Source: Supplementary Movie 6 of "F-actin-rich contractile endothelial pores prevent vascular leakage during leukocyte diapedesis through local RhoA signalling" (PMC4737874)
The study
The authors use cultured human umbilical vein endothelial cells (HUVECs) and mice to examine how the endothelium behaves, and how its barrier is maintained, when leukocytes cross it (diapedesis).

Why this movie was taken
It is a live recording of human blood neutrophils on a HUVEC layer under flow (0.8 dyne per cm2). In the paper's flow assays the endothelium is stimulated overnight with TNF-α; no depletion or inhibitor is mentioned for this movie. Green is Lifeact-GFP, which labels F-actin in the endothelial cells expressing it; red is VE-cadherin, a junctional protein (how it was labelled here is not stated). Three panels of the same field, apparently: left, transmitted light (DIC); middle, green and red fluorescence; right, overlay of all. Confocal microscope, 63x objective. Frames about 14 s apart for about 7 min; the printed clock runs from -01:48 to 05:21 min, and the caption does not say what time zero marks. No scale bar is visible.

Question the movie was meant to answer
What, if anything, happens to endothelial F-actin and VE-cadherin where neutrophils interact with and cross the endothelium, and when?

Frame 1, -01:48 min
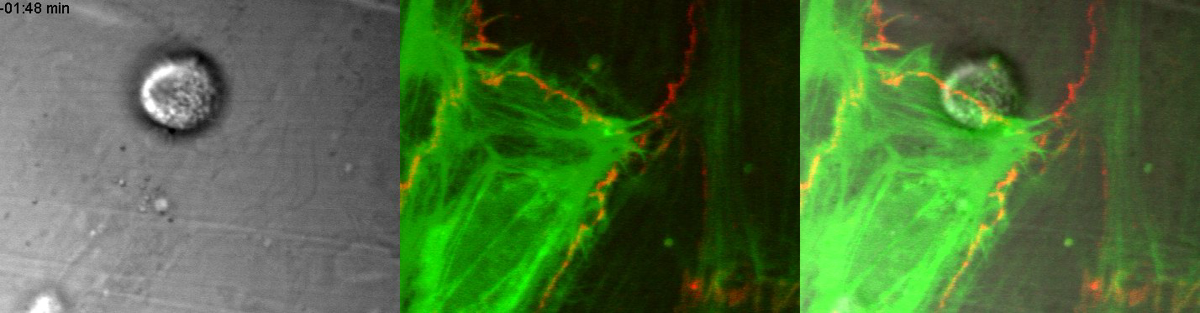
The endothelium here is a single sheet of HUVECs, held together by VE-cadherin, whose extracellular domains bind between neighbours and whose cytoplasmic tail links through catenins to F-actin. In TNF-α-stimulated endothelium, adhesion molecules such as E-selectin, ICAM-1 and VCAM-1 let flowing leukocytes roll, arrest and crawl. Neutrophils then cross mostly between cells, where VE-cadherin contacts must open locally and close again without leaking. The experiment asks whether endothelial actin and VE-cadherin reorganise at that spot, and when.

At this moment the neutrophil appears to be still on the luminal side: its body is round, granular and strongly refractile in DIC, with no flattened, dark part spread under the endothelium. It sits over the border of a strongly Lifeact-expressing cell, close to a corner where several endothelial cells meet, a site neutrophils often favour in other studies. VE-cadherin runs beneath it as a jagged but unbroken line, while the border below the corner is more segmented, which suggests junctions under actomyosin tension. Stress fibres cross the bright cell and converge on the corner; no actin ring surrounds the neutrophil. Its neighbours express little Lifeact, so actin changes on their side of the junction could go largely unseen.

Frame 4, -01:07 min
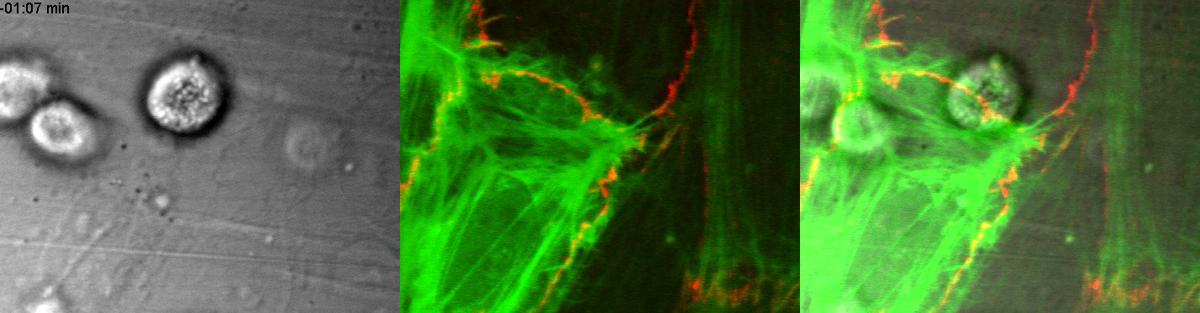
The first neutrophil stays arrested on the luminal surface for another 40 s. It remains round and refractile over the same border, with only a small bump at its edge and no flattened part beneath the endothelium. Firm adhesion is probably integrin-mediated, but the cell has not visibly polarized to crawl. Two more neutrophils have joined it upstream or nearby: they appear faint and one is teardrop-shaped at -01:21, then sharper and more compact at -01:07. This fits cells settling or being captured from flow, though focus alone could contribute. A third, blurred cell lies beyond the corner, probably above the focal plane.

The endothelial border is gradually reshaping. VE-cadherin bows outward beside the first neutrophil and kinks beneath it, without a clear gap, while Lifeact-rich spikes and ruffles shift along that edge. Similar fringes and junctional shifts occur away from the neutrophil, so this may be ordinary junction turnover. No actin ring has formed, so this is still the adhesion stage.

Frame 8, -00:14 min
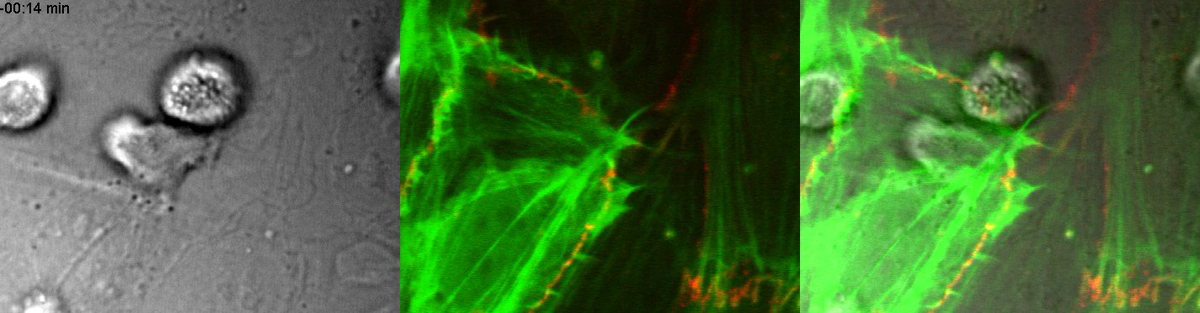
One of the later-arriving neutrophils, not the first, has switched from adhesion to polarized crawling. Over about 50 s it elongates and moves toward the multicellular corner. By -00:14 it has a thin, fan-shaped front spread toward the corner and a compact, refractile rear. Such a shape probably reflects Rac-driven actin assembly at the front and myosin contraction behind, with integrins gripping ICAM-1. The first neutrophil stays round and arrested over its border.

The endothelium shows no clear opening yet. The Lifeact-poor strip between fibres near the crawler was there before it arrived, so it is not a new pore, and no actin ring is visible. From about -00:41 the endothelial cell extends pointed Lifeact-rich protrusions past its VE-cadherin border at and below the corner; whether the neutrophils provoke them is uncertain. VE-cadherin's late dimming also affects distant junctions and coincides with sharper stress fibres, so it suggests a focus shift rather than junction loss.

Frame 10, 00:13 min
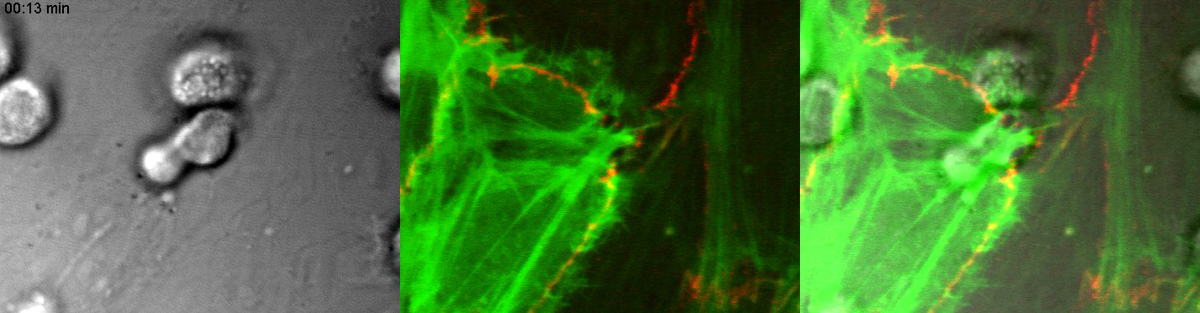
The crawling neutrophil has reached the multicellular corner and may be starting to breach it. Its fan-shaped front becomes a rounded lobe by 00:13 and stops advancing, while its compact, refractile rear draws closer, leaving a narrow waist. This could reflect squeezing into an opening, but a polarized neutrophil contracting its rear on the surface could look similar. Most of the cell still appears luminal.

The endothelium begins to open on both sides of the corner's tip. On the side facing the first neutrophil, one or two dark specks bordered by Lifeact and flecks of VE-cadherin appear at about -00:01 and are clearer at 00:13; on the other side a narrow slit opens between the bright cell's edge and a thin strand that carries Lifeact and VE-cadherin. All are far narrower than the neutrophil, so they are probably early micron-scale gaps. The corner's pointed protrusions have become a blunter, ruffled Lifeact edge, but no complete ring is visible. VE-cadherin brightens again on distant borders too, supporting the earlier focus explanation.

The first neutrophil stays round and luminal but is displaced by up to about a quarter of its width as the crawler wedges in beside it, with Lifeact fringes ruffling along the border below.

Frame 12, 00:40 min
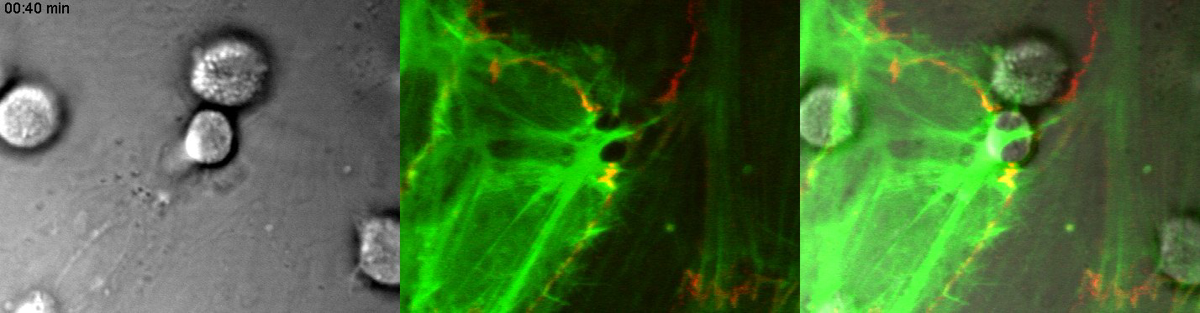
The neutrophil at the multicellular corner is now probably breaching the endothelium. Within about 27 s the specks on one side of the corner's tip grow and merge into one pore, while the slit on the other side rounds into a second, larger one. The bright cell's tip remains between them as a Lifeact-rich bridge. Both pores lie beneath the cell body and each is nearly half its width. They are darker than the dim neighbour itself, probably because the unlabelled neutrophil fills them and pushes the endothelium aside.

The neutrophil's rear lobe fades while its round body barely enlarges, and a faint, flat texture emerges beside it. This fits a first part spreading beneath the endothelium, but the rear could also have lifted out of focus.

The main VE-cadherin line is interrupted across the pores but persists at their ends, with a compact patch below the lower pore and a weaker one at the bridge's tip. A faint strand carrying VE-cadherin and Lifeact also runs along the lower pore's outer side. So the junction may be displaced toward the neighbour, or this pore may perforate the bright cell's thin margin. Lifeact is strong on the bright cell's side and about twice the neighbour's background along the strand, enough for an uneven rim. The first neutrophil stays luminal but is pushed farther from the corner.

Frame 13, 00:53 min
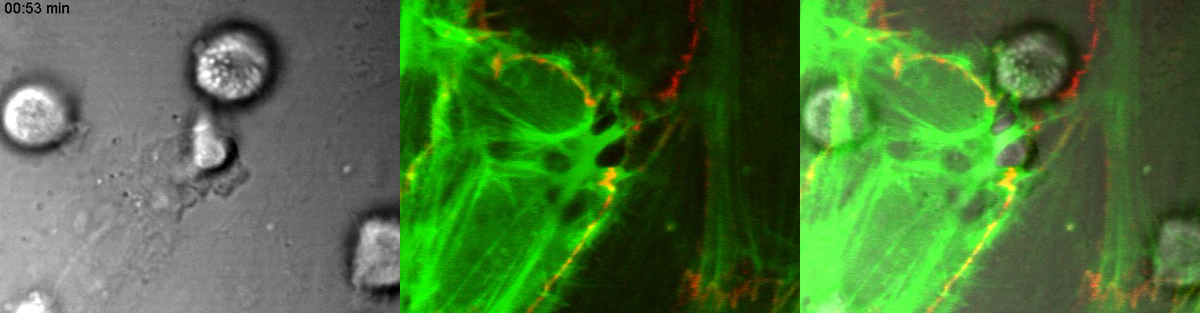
The neutrophil at the corner is now clearly crossing, and this is the fast phase. Within about 13 s its refractile luminal body shrinks to a small wedge, while a flat, ruffled, dark-edged sheet spreads around it, mostly beneath the Lifeact-bright cell. This supports the earlier reading: cell volume is passing through the pores into the subendothelial space, rather than the rear merely leaving focus.

The bright endothelial cell is being deformed from below. New oval Lifeact-poor patches appear beside and below the pores, and the dense fibre wedge at the corner thins and splits around them. The patches keep some Lifeact signal, unlike the nearly black pores, so they are probably places where neutrophil lobes push basal stress fibres aside, not new holes.

Both pores stay open and become more elongated, still separated by the actin-rich bridge. Lifeact borders them strongly on the bright cell's side and gathers into a curved bundle leading to the upper pore, perhaps bearing tension. A weaker Lifeact strand closes the outer side of the lower pore and carries faint VE-cadherin, so this pore is rimmed all round, though unevenly. VE-cadherin remains concentrated at the pores' ends and at the bridge's tip, favouring displacement over complete loss. The first neutrophil remains luminal.

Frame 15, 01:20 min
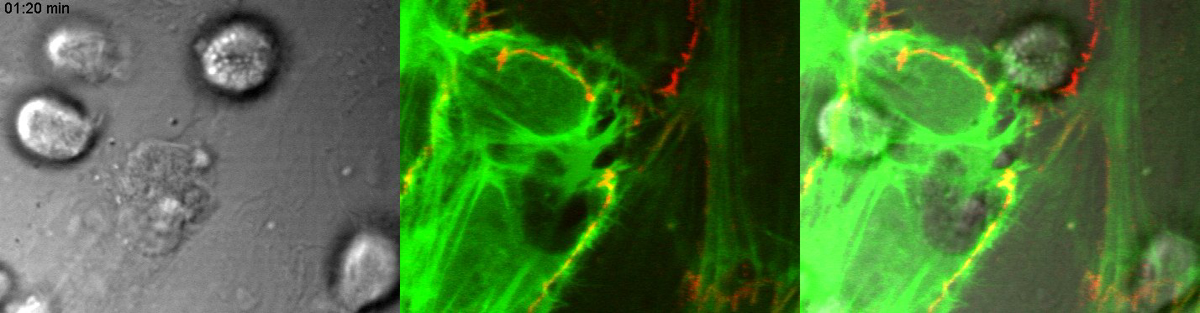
The neutrophil has moved nearly all of its body beneath the endothelium, and the corner is starting to narrow behind it. Its refractile luminal body is gone by 01:06, leaving a flat, granular sheet under the Lifeact-bright cell. By 01:20 only a small refractile knob remains, lying over the lower pore, so it is probably the tail still threaded through.

The separate Lifeact-poor patches merge into one large footprint matching the flattened neutrophil, supporting displacement of basal fibres from below. The footprint's darkest part is now nearly black, so the endothelium there may be very thin or lifted out of focus. VE-cadherin runs unbroken along its outer side, arguing against a second junctional gap.

Both pores lengthen at 01:06, the lower one becoming slimmer without losing area. Only in the next 14 s do they shrink: the dark core of the lower falls to about a third, and Lifeact strands cross the upper. Lifeact broadens in the bridge and pore margins, consistent with actin-driven constriction around the tail, though relaxation as the body leaves could contribute, since shrinkage begins once the bulk has passed.

The first neutrophil stays luminal and now lies off the bright cell's border, over the dim neighbour. Another briefly extends a lobe and largely retracts it, and a new neutrophil appears nearby.

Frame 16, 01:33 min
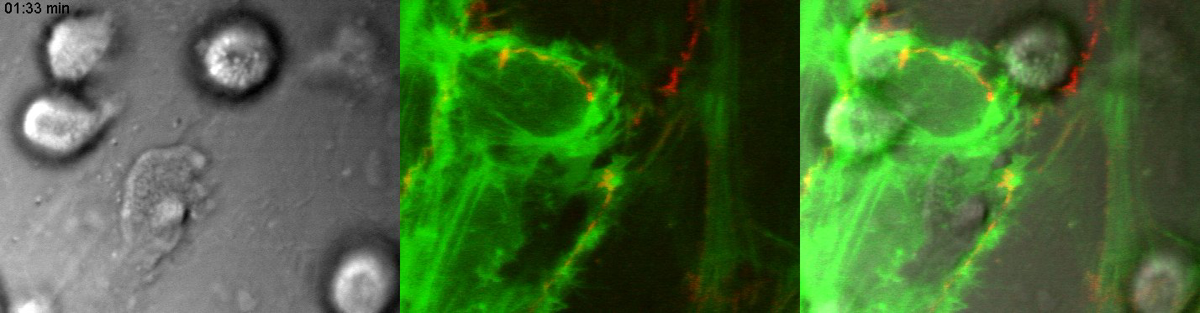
The endothelium is closing the passage while the neutrophil, now almost entirely beneath it, starts to move away. The upper pore has nearly filled with curved, crossing Lifeact strands, and the lower has shrunk to a short dark slit. The tail knob there has largely gone, so the trailing end has probably been drawn through. Filling this fast fits actin-driven closure, but the bright cell is also recoiling: the bridge's tip withdraws from the corner and the edge becomes rounded, while a patch of VE-cadherin stays behind on the neighbour's side. The old attachment between the two pores has probably let go. VE-cadherin does not bridge the interrupted junction, so actin appears to narrow the gap before the junction is visibly rebuilt.

The neutrophil becomes a smoother-edged crescent with a thin extension. The endothelium's Lifeact-poor footprint lengthens in the same direction, along the inside of the VE-cadherin border, and gains a ragged Lifeact-rich edge at its far end. This suggests crawling beneath the cell, displacing basal actin. Wider dimming of Lifeact and VE-cadherin probably reflects focus. The first neutrophil stays luminal; another nearby extends a narrow process.

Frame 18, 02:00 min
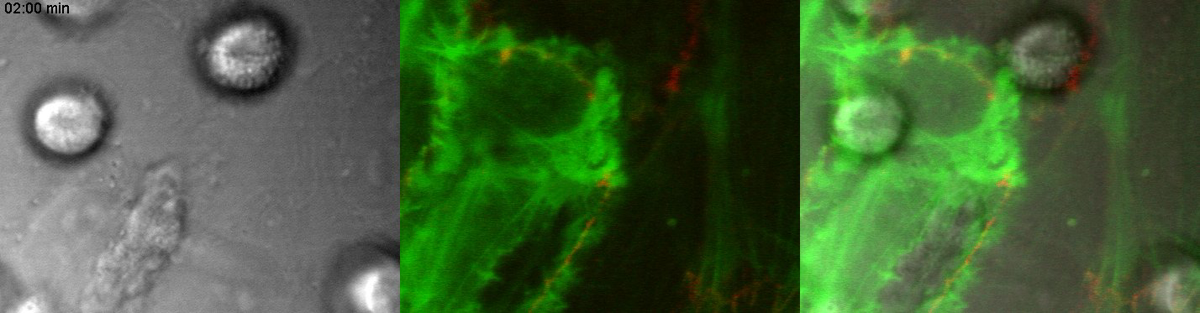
The endothelium is sealing the corner while the neutrophil crawls away beneath it. At 01:47 only a thin dark slit remains of the pores, and the bright cell's tip has pulled back by roughly a third of a neutrophil's width from where it touched its neighbours. By 02:00 Lifeact has filled the slit almost completely, leaving a dense, swirled patch with at most a faint dark spot inside, and the edge has begun to move outward again. Recoil may therefore have helped to close the pores, but actin stays concentrated after the cell body has left and the edge reverses, so the later phase is probably active; gathered membrane could also look denser. VE-cadherin persists beside the patch, but within the former gap it is now weak even relative to other borders. General dimming and blurred stress fibres suggest a focus shift as well.

The neutrophil becomes a narrow, ruffled cell, its rear withdrawing from the corner as it moves along the inside of the VE-cadherin border. Its Lifeact-poor footprint narrows and shifts with it, while Lifeact returns at the end nearest the corner. This supports displacement of basal actin from below and shows that it recovers quickly.

On the luminal side, the first neutrophil stays round, another retracts its process, and a third leaves the field, so adhesion alone does not commit a cell to crossing.

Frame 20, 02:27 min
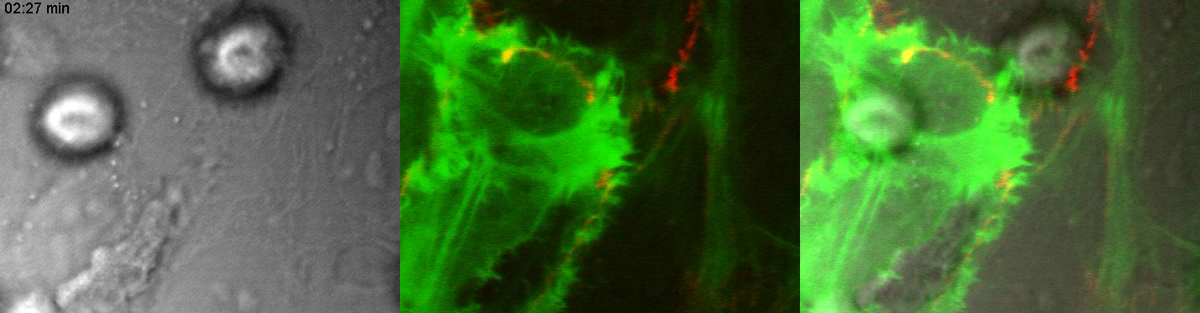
The endothelium has sealed the passage at the corner and is now pushing its edge outward there. The last faint dark spot in the Lifeact patch is barely visible at 02:13 and gone by 02:27, leaving a dense, continuous actin sheet. From its margin, pointed protrusions extend past the VE-cadherin line toward the dim neighbour, regaining part of the ground lost when the tip pulled back. In other HUVEC work, transmigration pores are closed by actin-driven ventral lamellipodia as VE-cadherin adhesion is restored (PMC12053001); this movie fits the first step but does not identify the pathway. Sharper basal fibres and changed DIC suggest a lower focus, yet Lifeact at the corner is about 1.5 times that in a distant bright region, whereas the two were about equal before the crossing, so the actin enrichment is real.

VE-cadherin still stops on either side of the patch, so actin closure continues to precede visible junction rebuilding.

The neutrophil crawls farther beneath the bright cell, drawing out a narrow tail toward the corner; its Lifeact-poor footprint moves with it. Two luminal neutrophils stay round and arrested, while another leaves the field.

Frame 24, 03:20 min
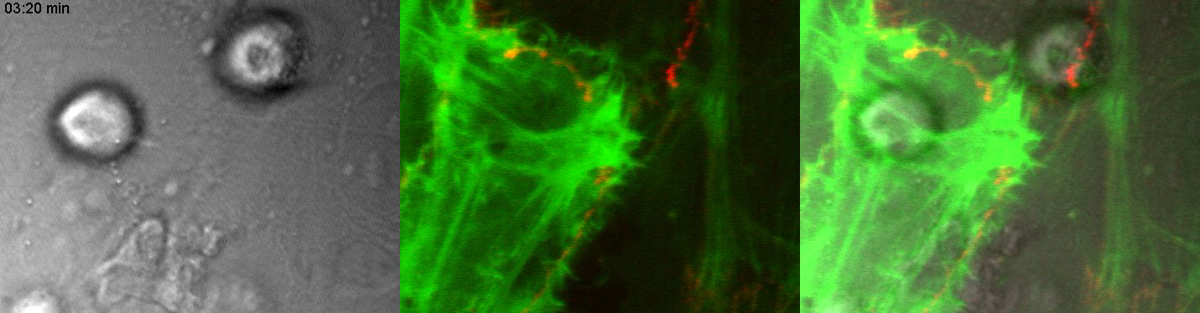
The neutrophil has turned and is now passing beneath the endothelial border, spreading under the dim neighbour. Its narrow tail rounds into a blunt lobe by 02:40 and retracts slowly. At the same time a small dark patch appears in the neighbour's faint Lifeact just across the border; it grows steadily and by 03:20 underlies a ruffled, lobed sheet, probably a new actin-driven front. This is a second footprint, so the neighbour's basal actin is displaced too. VE-cadherin along this stretch nearly disappears between 02:40 and 03:07, while a distant border stays bright, then returns as a nearly continuous line at 03:20. The neutrophil may have lifted the junction out of focus or loosened it briefly. Since no pore opens and the cell never becomes refractile, it is probably passing under the junction in the subendothelial space, not crossing a second time.

The bright cell's Lifeact-poor footprint stays dark until 03:07, then loses more than half its area within one frame as aligned fibres fill it. That fits displaced basal actin returning as the neutrophil leaves, although sharper focus probably contributes, since a lobe still remains beneath this cell.

The corner remains sealed, its dense actin resolving into fibres while spikes persist at the edge; VE-cadherin still does not visibly bridge the former gap. The two luminal neutrophils remain arrested.

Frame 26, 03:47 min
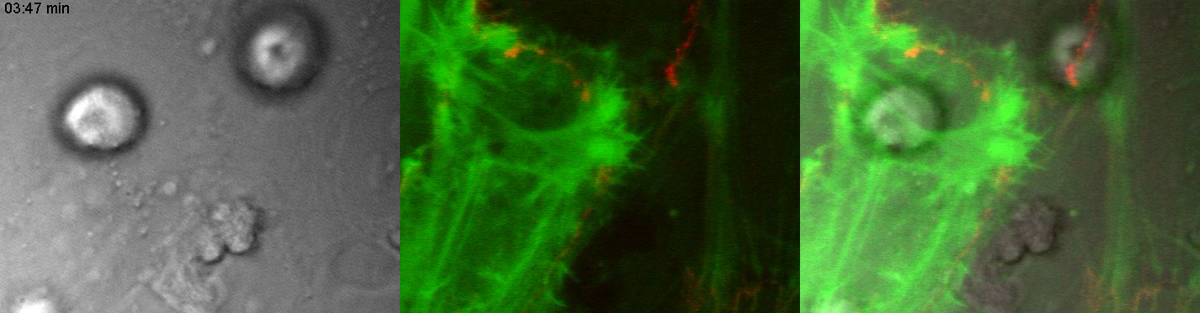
The neutrophil has now pulled almost all of its body from beneath the bright endothelial cell and is spreading under the dim neighbour. By 03:34 the lobe left behind under the bright cell has gone, and a compact, lobed part with dark edges lies beyond the border, joined to a flatter sheet near it; which is the front is unclear. It stays non-refractile, fitting continued subendothelial movement. The neighbour's faint Lifeact is cleared in a sharply bounded patch that coincides with the cell and nearly doubles in area from 03:20 to 03:47, so this cell too carries a moving footprint.

In the bright cell, the last Lifeact-poor wedge beside the border fills by 03:34 and stays filled, even as overall sharpness falls at 03:47. This strengthens the view that basal actin was reversibly displaced. VE-cadherin remains as a segmented line there, with no new pore; its late dimming also affects distant junctions.

The corner stays sealed and spiky, still without a clear VE-cadherin bridge. The first neutrophil, now over another VE-cadherin border beyond the corner, loses its uneven edge, rounds and shifts slightly; the other luminal one stays arrested.

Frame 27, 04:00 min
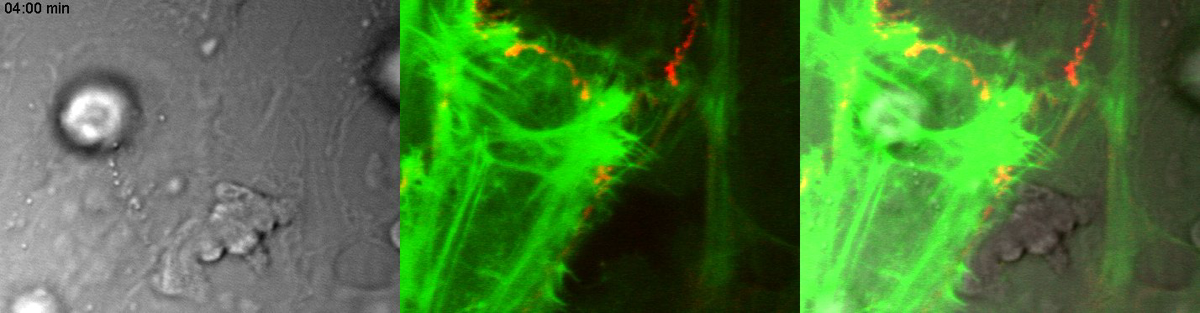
The neutrophil keeps spreading under the dim neighbour as one broad cell. The compact part and flatter sheet seen at 03:47 now form a continuous ruffled, dark-edged body, with angular lobes reaching away from the bright cell. This suggests its leading side points into the neighbour's territory, with the rear still near the border. The cleared patch in the neighbour's Lifeact enlarges with it and follows its outline, confirming the second footprint.

The bright cell keeps its recovered fibres, and hooked Lifeact spikes line its edge beside the neutrophil. They may be protrusions or retraction fibres. Lifeact and VE-cadherin brighten even at distant sites, so this is mainly refocusing, not new assembly. The corner remains sealed, but VE-cadherin still does not clearly bridge it.

The first neutrophil, which had stayed luminal since the start while creeping about one and a half cell widths from its original place, has detached within 13 s; the refractile cell now cut by the field edge is probably the same one, carried off by flow. The remaining round neutrophil is one of the later arrivals and stays arrested. So firm adhesion for several minutes need not lead to crossing.

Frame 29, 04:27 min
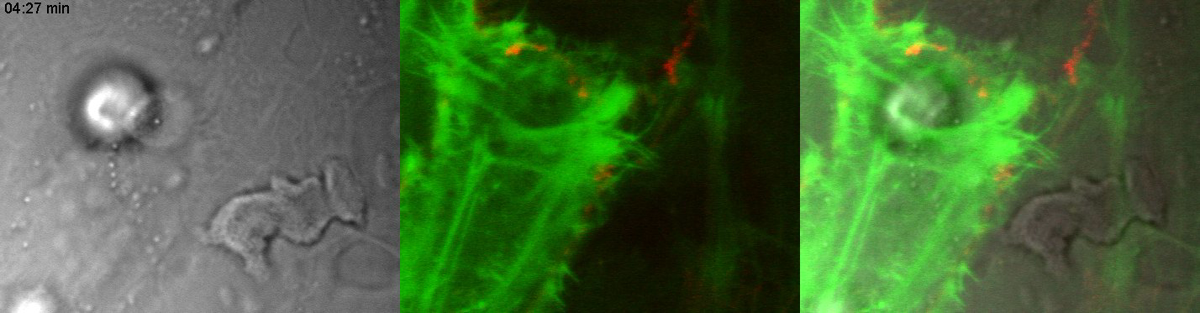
The neutrophil is leaving the border and crawling deeper beneath the dim endothelium. By 04:14 it has extended a short side lobe and reached a bundle of stress fibres. By 04:27 a broad, flat front lies just beyond that bundle, joined to the body by a narrower neck. A thin, dotted VE-cadherin line has run along the near side of this bundle since the start, so the neutrophil is passing under a second endothelial border into a third cell's territory. Its footprint supports this: the cleared patch stops at the bundle at 04:14, and a separate patch appears beyond it at 04:27, with the bundle continuous between them. Shape changes this fast suggest that several actin-driven lobes compete until one leads. The neck suggests squeezing beneath a tense bundle; in other work, neutrophils deform to pass focal adhesions, which anchor such fibres, through gaps as small as 2 µm (PMC8167051).

The rear has pulled clear of the bright cell, leaving only short points. The corner remains sealed and spiky, with no visible VE-cadherin bridge. Lifeact and VE-cadherin dim everywhere at 04:27, which fits defocus rather than disassembly.

The remaining luminal neutrophil, a later arrival, shows a small lobe facing the corner and shifts slightly that way. This may be early polarization. The detached first neutrophil has left the field.

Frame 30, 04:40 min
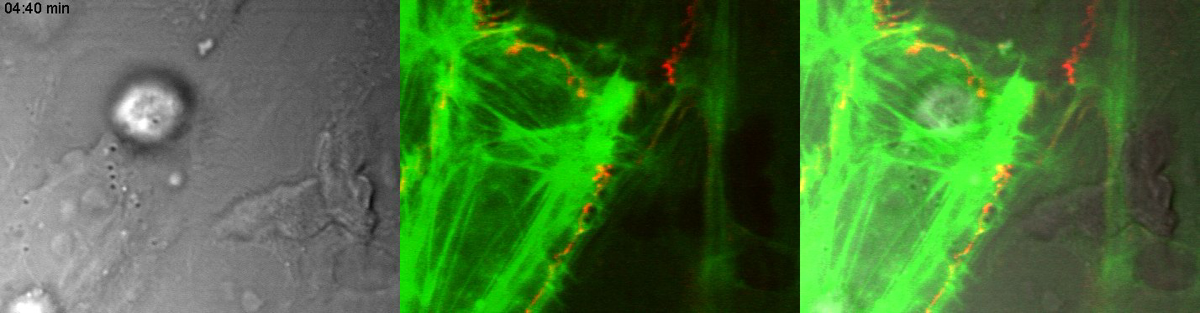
The remaining luminal neutrophil, a later arrival, has now begun to move. Within 13 s it travels about half its own width toward the sealed corner, while staying round and refractile. With no clear fan-shaped front, it could be crawling or being shifted by flow, although the lobe that faced this way at 04:27 favours early crawling. Beneath it, the endothelium shows no new pore or actin ring.

The crossed neutrophil spreads farther beneath the dim endothelium. Its front widens along the far side of the stress-fibre bundle, while its rear becomes a thin sheet on the near side. The cleared patch in Lifeact is now much larger beyond the bundle, while on the near side Lifeact is already returning. The bundle and the dotted VE-cadherin line beside it stay continuous between the two parts, so the cell is passing beneath this second junction without opening a visible pore.

Lifeact and VE-cadherin sharpen everywhere, so this is refocusing. The corner stays densely actin-filled, still without a clear VE-cadherin bridge, although the line below it is crisp in this frame.

